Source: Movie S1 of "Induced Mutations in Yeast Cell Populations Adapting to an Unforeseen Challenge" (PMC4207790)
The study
The authors use haploid Saccharomyces cerevisiae (strain YPH499) in which HIS3, a gene essential for making histidine, is carried on a plasmid under the galactose-inducible GAL1 promoter. Glucose represses this promoter, so glucose medium lacking histidine is a challenge for these "rewired" cells. The authors follow lineages founded by single cells and examine their growth and genomes.

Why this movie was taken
To follow one lineage, founded by a single naïve rewired cell, over many days. Cells were grown in galactose medium lacking histidine, spread on agar with glucose and no histidine, and kept at 30°C for 10–20 h before imaging. Bright-field on an inverted microscope, single panel, no fluorescent marker; one image per hour, focus corrected by hand about every 8 h. The printed clock runs from 12 to 251 hrs (hours after plating, as far as the paper indicates). Scale bar 100 µm.

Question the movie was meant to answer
Does the lineage grow on this medium, and how do its size and shape change over time and across the colony?

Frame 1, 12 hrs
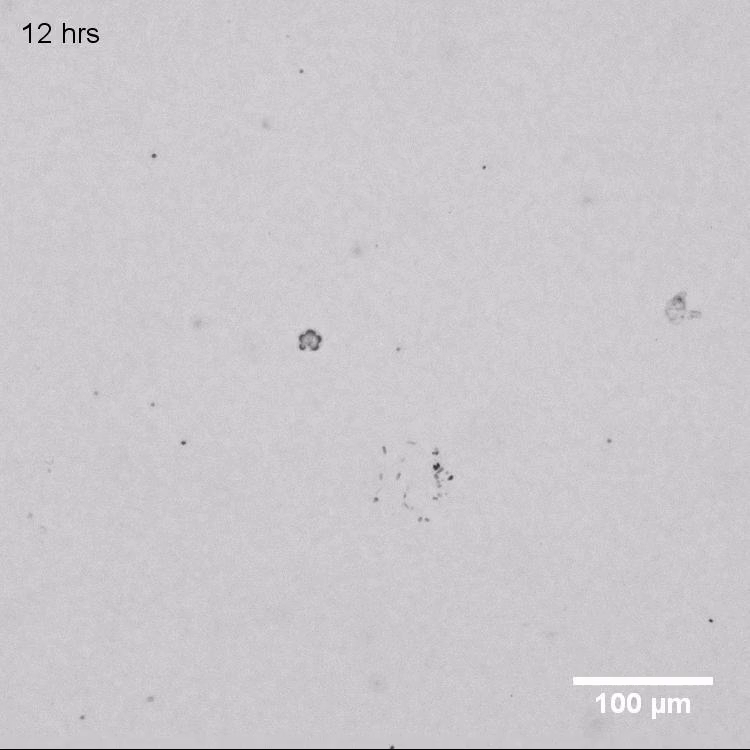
The system is a microcolony of haploid budding yeast whose histidine supply has been tied to the wrong sugar switch. His3 (imidazoleglycerol-phosphate dehydratase) catalyses an essential step of histidine synthesis. Here its only useful source is the plasmid gene behind GAL1. In galactose, Gal3 relieves Gal80's block on Gal4, which drives that promoter. In glucose, Mig1-type repression, reduced Gal4 and poor inducer uptake are known to shut it down. The cells therefore sit on a favoured carbon source but should be unable to make enough histidine, and the movie tests whether one lineage can nevertheless grow.

At 12 hrs the founder has most likely already budded a few times: the compact, five-lobed rosette, roughly 17 µm across, fits about five or six cells still touching, each lobe about the size of a haploid cell. That is only two to three doublings, whereas unstressed yeast at 30°C would typically have produced dozens of cells or more. Inherited His3 protein and stored histidine probably paid for these divisions, although leaky GAL1 expression is also possible. One frame cannot tell whether the cells are still dividing slowly or have stalled. The scattered specks and fragments elsewhere lack yeast-like outlines and are probably not part of the lineage.

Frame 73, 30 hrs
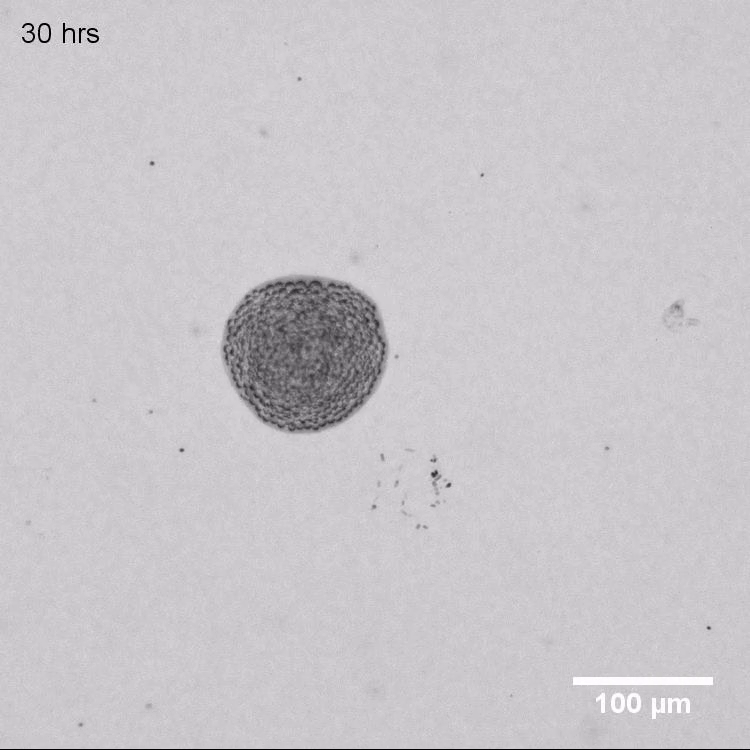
The lineage is growing, so its cells must be getting histidine despite the repressing sugar. The founder's small cluster has become a compact, nearly round colony about 115 µm across. Its footprint roughly doubled every 3 h until 24 hrs, slow compared with about 1.5-2 h for unstressed yeast, and it grew about 45-fold over the interval. That is at least five further doublings, so the 12-hr cells had not stalled. With the earlier two or three, a founder's His3 would be diluted at least 200-fold. That does not rule out inheritance: GAL transcripts rise up to 1000-fold in galactose (PMC7599190), so the founder may have carried a large excess of enzyme. Inherited His3, leaky or partly restored GAL1-HIS3 expression and trace histidine all remain possible; the frames show no expression.

After 24 hrs the footprint doubles more slowly. The interior darkens as cells overlap, so the colony is probably thickening, and footprint alone now underestimates cell number; crowding or falling His3 could also be slowing division. Cells stay packed in smooth, even arcs along the rim, without filaments. The outlying specks have not grown, consistent with debris.

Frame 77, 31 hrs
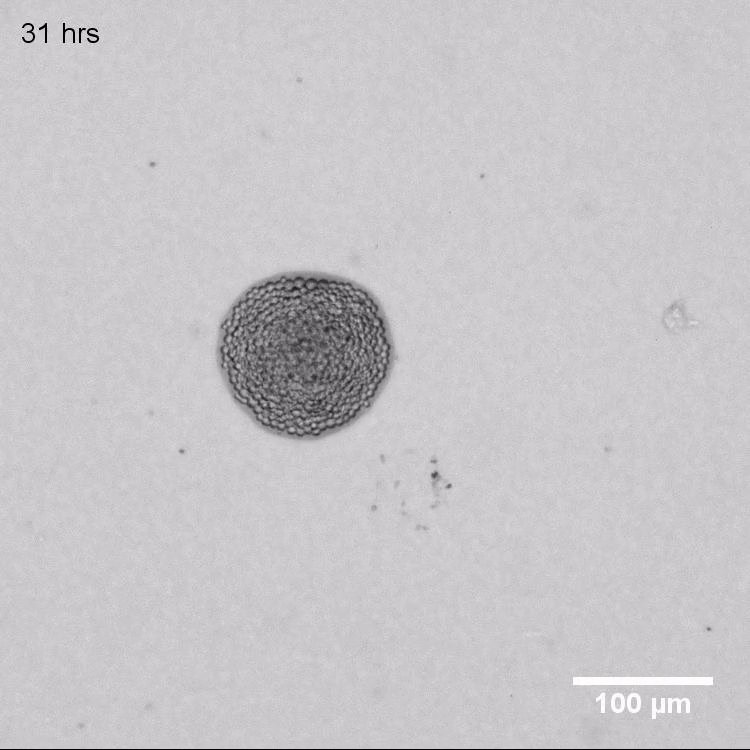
The colony is still growing, so its cells continue to obtain enough histidine to divide in glucose. Its diameter rises from about 115 to 122 µm in an hour, roughly 12% more footprint. The edge advances about 3-4 µm, less than one cell width, and nearly equally on all sides. That fits division spread around the colony, with daughters pushing neighbours outward, rather than one fast-growing sector taking over.

At this pace the footprint would double in about 5-6 h, in line with the slowing after 24 hrs, although a focus change makes a one-hour estimate rough. Rounded cells now resolve individually in several rows near the rim while the centre stays crowded and overlapping, which supports a thinner margin around a thicker core. The cells' brighter interiors come from that refocusing and give no evidence of a physiological switch. Growth upward could therefore still hide part of the increase in cell number.

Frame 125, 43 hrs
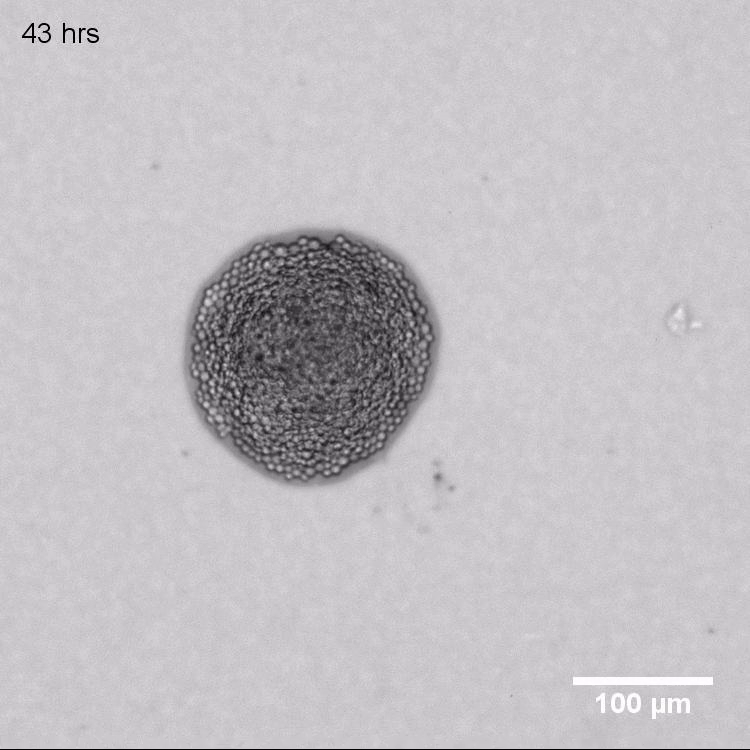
The lineage keeps growing in glucose, so its cells are still getting histidine, but the colony's spread has left the exponential regime and is slowing steadily. Its diameter rises from about 122 to 180 µm, a 2.2-fold larger footprint in 12 h, or about 10 h per doubling. The rim advances at about 3 µm/h at first but only about 2.2 µm/h by 37-42 hrs, about one cell row every two hours.

A colony in which only the outer rows drive spread would hold a constant edge speed, with inner daughters pushed upward or dividing less. The dense, overlapping core surrounded by rows of resolvable rounded cells fits that geometry, but the falling speed means something else is added: fewer or slower-dividing rim cells, more growth upward, or a declining His3 supply. Footprint cannot separate these.

A small notch in the rim persists from about 37 hrs, yet no sector outgrows the rest, so there is no sign of a faster subclone.

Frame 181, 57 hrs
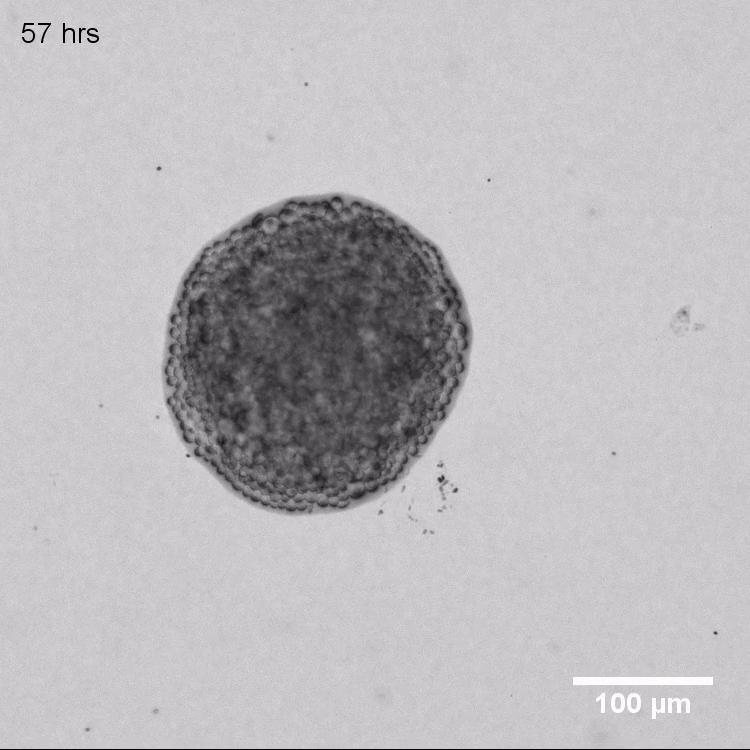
The lineage is still dividing in glucose, but its outward spread keeps slowing. The colony widens from about 180 to 225 µm, enlarging its footprint about 1.6-fold in 14 h. The rim advances at about 1.6 µm/h until the low fifties and about 1.3 µm/h by 54-57 hrs, continuing the gradual decline. Lost spread does not necessarily mean lost division: the crowded core widens between 43 and 52 hrs, so more daughters are probably being displaced upward. Declining histidine synthesis could also lengthen the cell cycle, and footprint cannot separate the two. The sudden darkening by 55 hrs comes with refocusing on the agar, not a physiological switch.

The rim moves outward at broadly similar rates all round, so no faster subclone is apparent. One rounded cell near the rim becomes markedly larger than its neighbours and stays so, perhaps because it keeps growing while its division is delayed.

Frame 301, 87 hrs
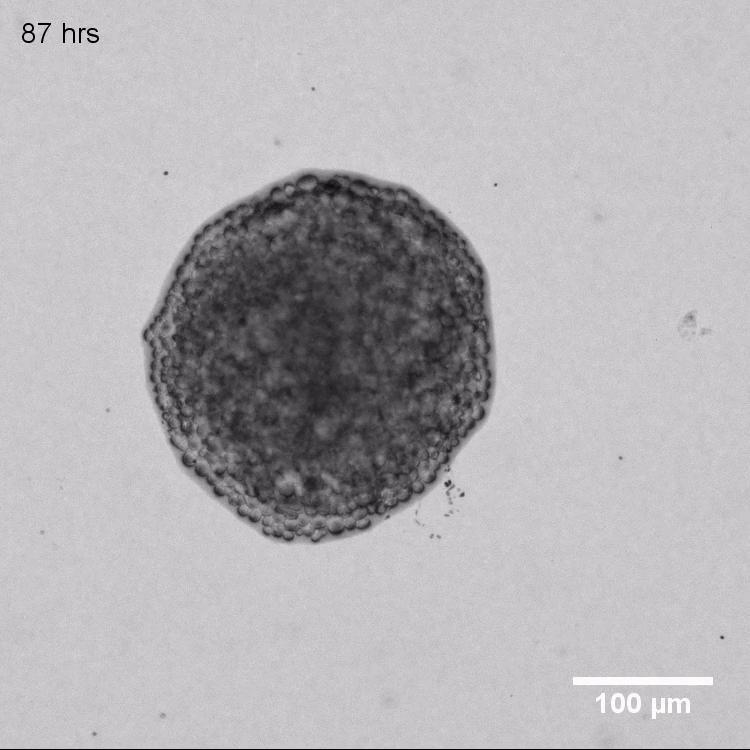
The colony's outward growth is nearly running out: its diameter rises from about 225 to 259 µm, only about 1.3-fold more footprint in 30 h. The rim advances about 0.9 µm/h until 72 hrs, then only about 0.3 µm/h, although focus blurs the late edge. At 67 and 82 hrs the inner cells are sharp while the rim is blurred, direct support for a dome with its centre above the edge. Stacking alone seems insufficient to explain the slowdown, because rim cells have free agar ahead yet hardly extend onto it. Their division has probably slowed, perhaps through too little His3 or local nutrient loss.

More cells near the rim now look enlarged, as if growth continues while division lags, although adjoining buds could exaggerate this. The edge also becomes angular, with a small point emerging by 72 hrs and less advance on the side facing the debris. Local division therefore varies, but the point does not expand into a fast-growing sector.

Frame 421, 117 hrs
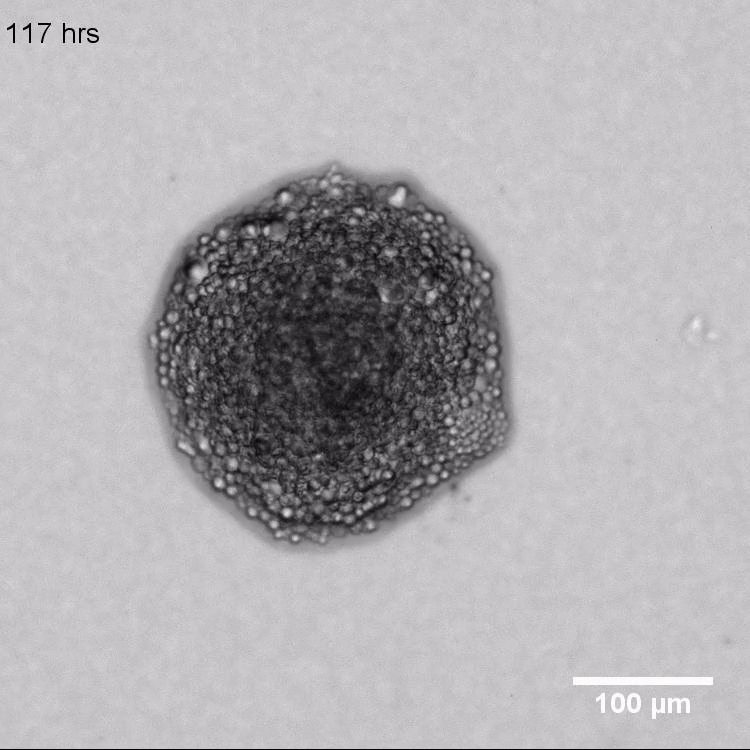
Most of the colony has stopped spreading, but one small group of rim cells has resumed rapid division. Once a slight drift of the field is allowed for, most of the edge moves only 2-3 µm between 87 and 108 hrs. Beside the debris, however, a patch of small, tightly packed cells appears by 112 hrs and by 117 hrs has become a bulge roughly 40 µm across, pushing the local edge out by some 20 µm. Going from at most a few such cells at 107 hrs to dozens implies doublings of only a few hours, so glucose and space were not limiting there.

The patch's neighbours on the rim are larger, and some swollen bodies reach about 15 µm, consistent with growth continuing after division failed, though some could be dying cells. The compact patch suggests descent from one or a few cells that regained histidine supply, perhaps by derepressed GAL1-HIS3, more plasmid copies or a mutation. Local histidine leakage from dying neighbours is an alternative. This is the first convincing fast sector, and only its persistence would favour a heritable change. Elsewhere on the rim, about a quarter of the way round, a lone cell has also budded outward and made a short chain of a few small or elongated cells. Division there is slow, so arrest outside the patch is not complete.

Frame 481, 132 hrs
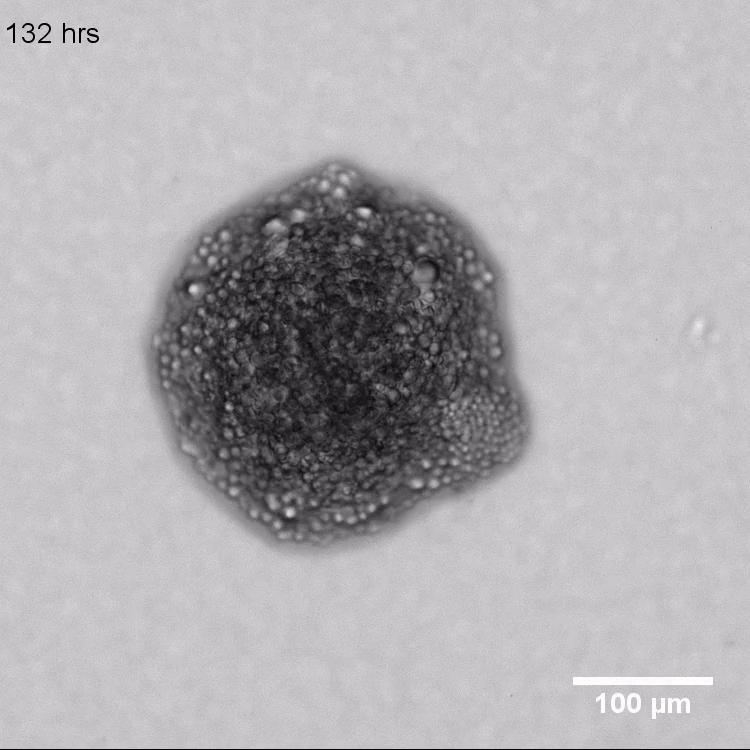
The fast-growing patch has persisted, so its cells still divide while the rest of the lineage stays largely arrested. It widens steadily from roughly 40-50 to 60-65 µm across, and its rim advances about 12 µm in 15 h, about 0.8 µm/h. Most of the remaining edge hardly moves beyond focus blur. The exception is the budding chain, which by 121-130 hrs has become a small pointed tip of several cells, some of them elongated. Their slow addition shows limited division there too, perhaps on a marginal histidine supply.

The patch's footprint only about doubles, slower than its emergence suggested. Part of the division probably goes upward: at 132 hrs its inner cells are sharp in the same raised focus that blurs the main rim, as expected if they are piling into a small dome.

The patch's progeny stay small and tightly packed, while larger cells right beside them do not join in. That sharp boundary weakens the idea of histidine leaking from dying neighbours, which should feed both, and favours a state passed from mother to daughter, either mutation, plasmid gain or stable GAL1-HIS3 derepression. Bright-field images cannot tell these apart.

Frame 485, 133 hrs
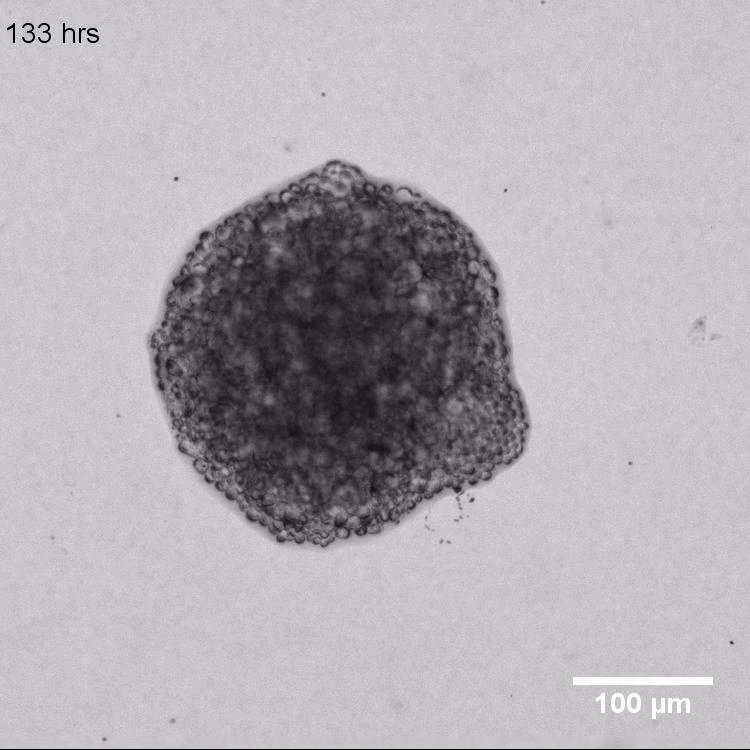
The system did not measurably change in this hour: the arrested majority and the dividing patch both hold their outlines. At the patch's recent pace of just under 1 µm/h, its advance would be only a fraction of a cell width, too little to detect across the refocus to the agar, so this is no evidence that it has paused.

With the rim now sharp, most of the main edge proves to be made of separate, rounded cells, many of them roughly 6-9 µm across, with no new outgrowth onto the free agar. That confirms its standstill was not just focus blur. The small pointed tip is the exception: its several cells stand up to about 9 µm beyond the edge of a day earlier, so limited division there was real. The patch's outer rows are smaller, about 5 µm, and evenly packed, in keeping with cells that complete division before they swell. Its inner part is blurred at this level, which supports upward piling. The intact outlines of the large rim cells fit enlargement without division, but bright-field cannot show whether they are still alive.

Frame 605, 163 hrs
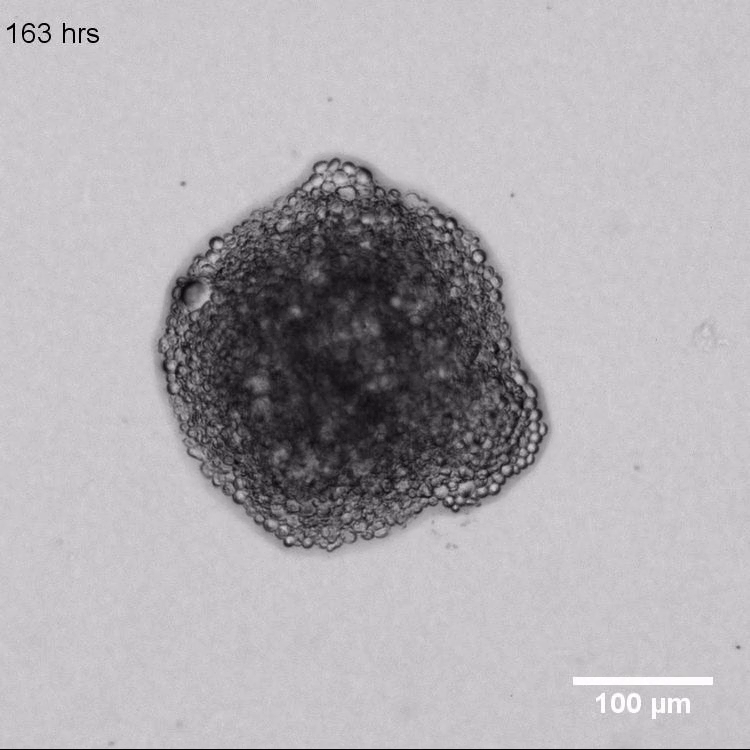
The patch is still dividing, but its daughters now add more height than spread. After allowing for field drift, its rim advances only about 8-10 µm in 30 h, roughly 0.3 µm/h against just under 1 µm/h before, and it creeps over the adjacent debris. Its once translucent interior has darkened towards the thick core, even in views focused on the agar, so cells are piling up as they did in the parent colony. Slower spread therefore need not mean the patch has lost its histidine supply, although slower division could contribute. Its continued growth beside a nearly static margin still favours an inherited state.

Elsewhere, the main exception is the pointed tip, which protrudes about 7 µm further. It gains a few cells by about 148 hrs and then holds a dozen or so, which swell to about 9-12 µm. A brief run of divisions followed by enlargement therefore fits better than either alone, as if supply there was only enough for a few cycles. On another part of the rim, a rounded body has grown to about 20 µm, far beyond normal haploid size. It may be a grossly swollen, perhaps dying, cell, but bright-field cannot confirm that it is a single cell.

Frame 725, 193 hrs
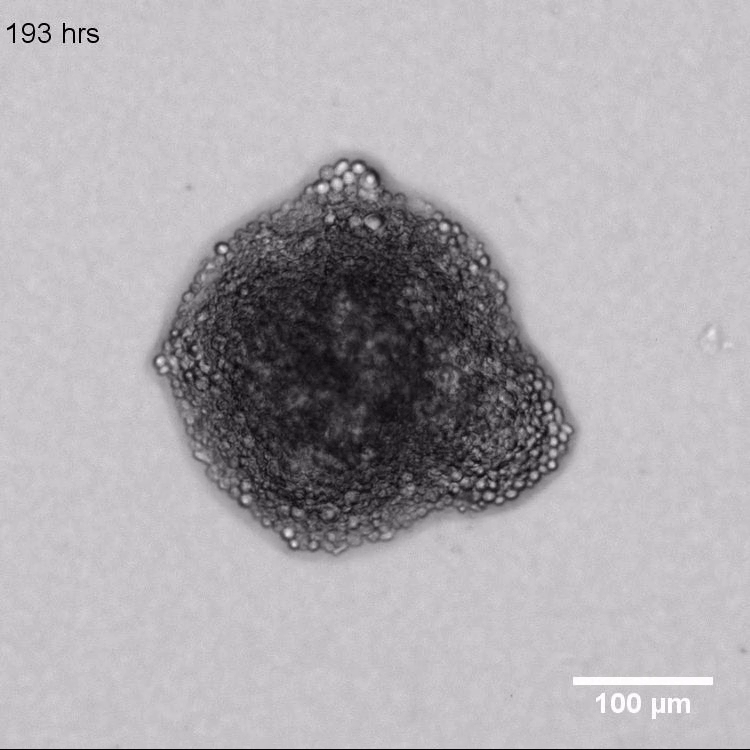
The patch is still the only part of the lineage growing substantially. After drift correction, its leading rim advances about 15 µm in 30 h, or 0.5 µm/h, so the slowdown to 0.3 µm/h was not the start of arrest. The advance is uneven: its far end becomes a point, gaining most in the last hours, while its flank barely moves. The patch's inner cells are again sharp above the agar, consistent with continued piling. Division sustained for about 80 h favours an inherited state.

Elsewhere the rim is nearly static. On the far side of the colony one narrow cell emerges at 175 hrs and a smaller one appears beyond it by 177 hrs, most likely its bud. The outer cell then swells, and by 193 hrs two or three enlarged cells stand roughly 10 µm beyond the old edge. This looks like one or two divisions followed by enlargement, not a new patch. A dark-rimmed body appears just behind them in the same hours, so pushing from inside may have helped.

The large rounded body reaches about 25 µm, then vanishes between 182 and 183 hrs, and the rim there slumps inward. So abrupt a loss fits lysis of a swollen cell better than displacement. Because the protruding cells appeared first, histidine released by that loss cannot have started them.

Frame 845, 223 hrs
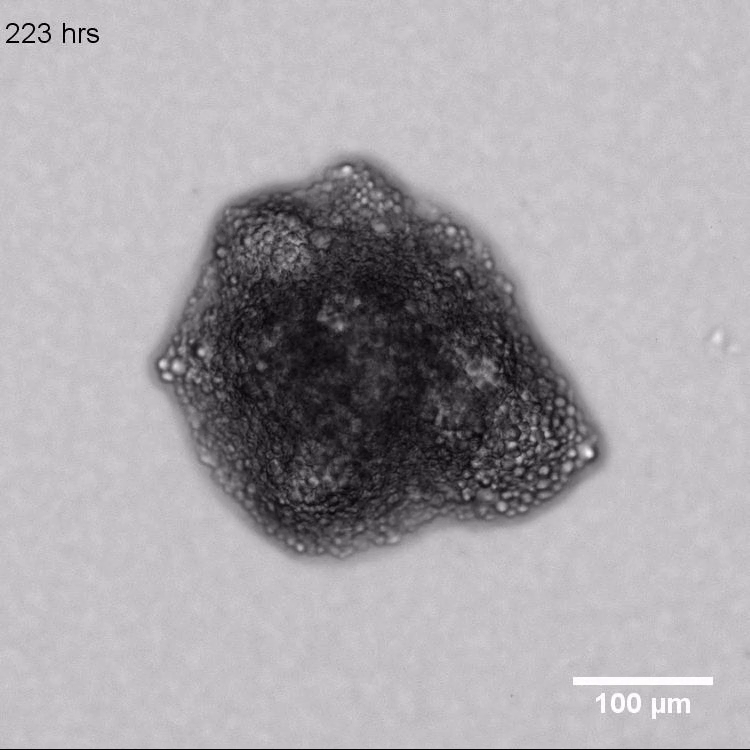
A second group of cells has resumed vigorous division, roughly opposite the first patch and separated from it by largely arrested colony. The previously flat rim there becomes angular by 208 hrs, then swells into a lobe. By 223 hrs it advances locally by some 15-20 µm, while a raised crown of tightly packed cells about 50 µm across rises inside it, repeating the first patch's outward-then-upward growth. Most of the neighbouring rim stays nearly static, arguing against a general change in the medium. The old pointed tip, next to this lobe, also changes: by about 219 hrs small, fresh-looking cells lie among its swollen ones, so it may be dividing again on its own or with the lobe.

The first patch still divides: its point extends about 20 µm after drift correction, about 0.6-0.7 µm/h, while its lower flank hardly moves. A single body at the very tip swells, however, and accounts for part of that extension.

Two separated recoveries within one small colony probably reflect a fairly frequent switch, such as plasmid gain, GAL1-HIS3 derepression or a common class of mutation, though both could descend from one earlier altered cell. The few cells that protruded at 193 hrs have not formed a sector, so they look like a brief run of division rather than a sustained recovery.

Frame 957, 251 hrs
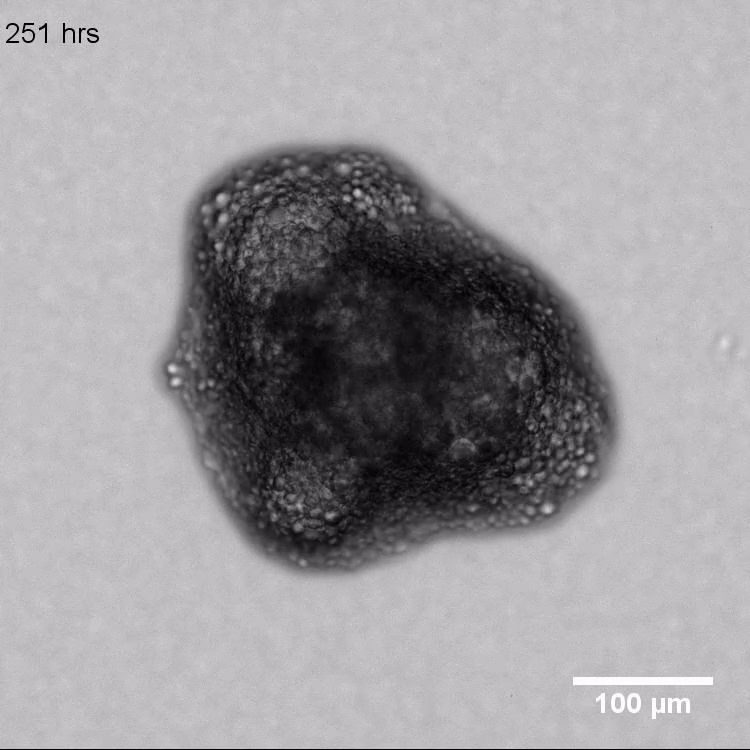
Growth is no longer confined to isolated patches: recovery now reshapes much of the colony. The second patch's raised crown widens from about 50 to 80 µm, and its rim advances nearly 30 µm. Small cells also multiply inside the old pointed tip beside it, and together they fill the indentation between them. At the first patch's point, the swollen body flattens to a pale ghost between 228 and 230 hrs while still in place, which fits lysis rather than displacement. The point is lost and its site hardly advances afterwards. The adjoining straight flank then bulges by about 30 µm, either because patch descendants spread along it or because neighbours recovered too.

A third raised crown, about 50 µm across, becomes distinct by 237 hrs with a smaller local advance, probably another recovery. The far-side projection with a few large cells stays put, so recovery is still local. Several sites favour a frequent heritable switch restoring histidine supply, perhaps GAL1-HIS3 derepression or plasmid gain, though common ancestry or locally shared histidine remains possible. The lineage has therefore grown, nearly stalled and resumed unevenly, ending as a three-lobed mound.

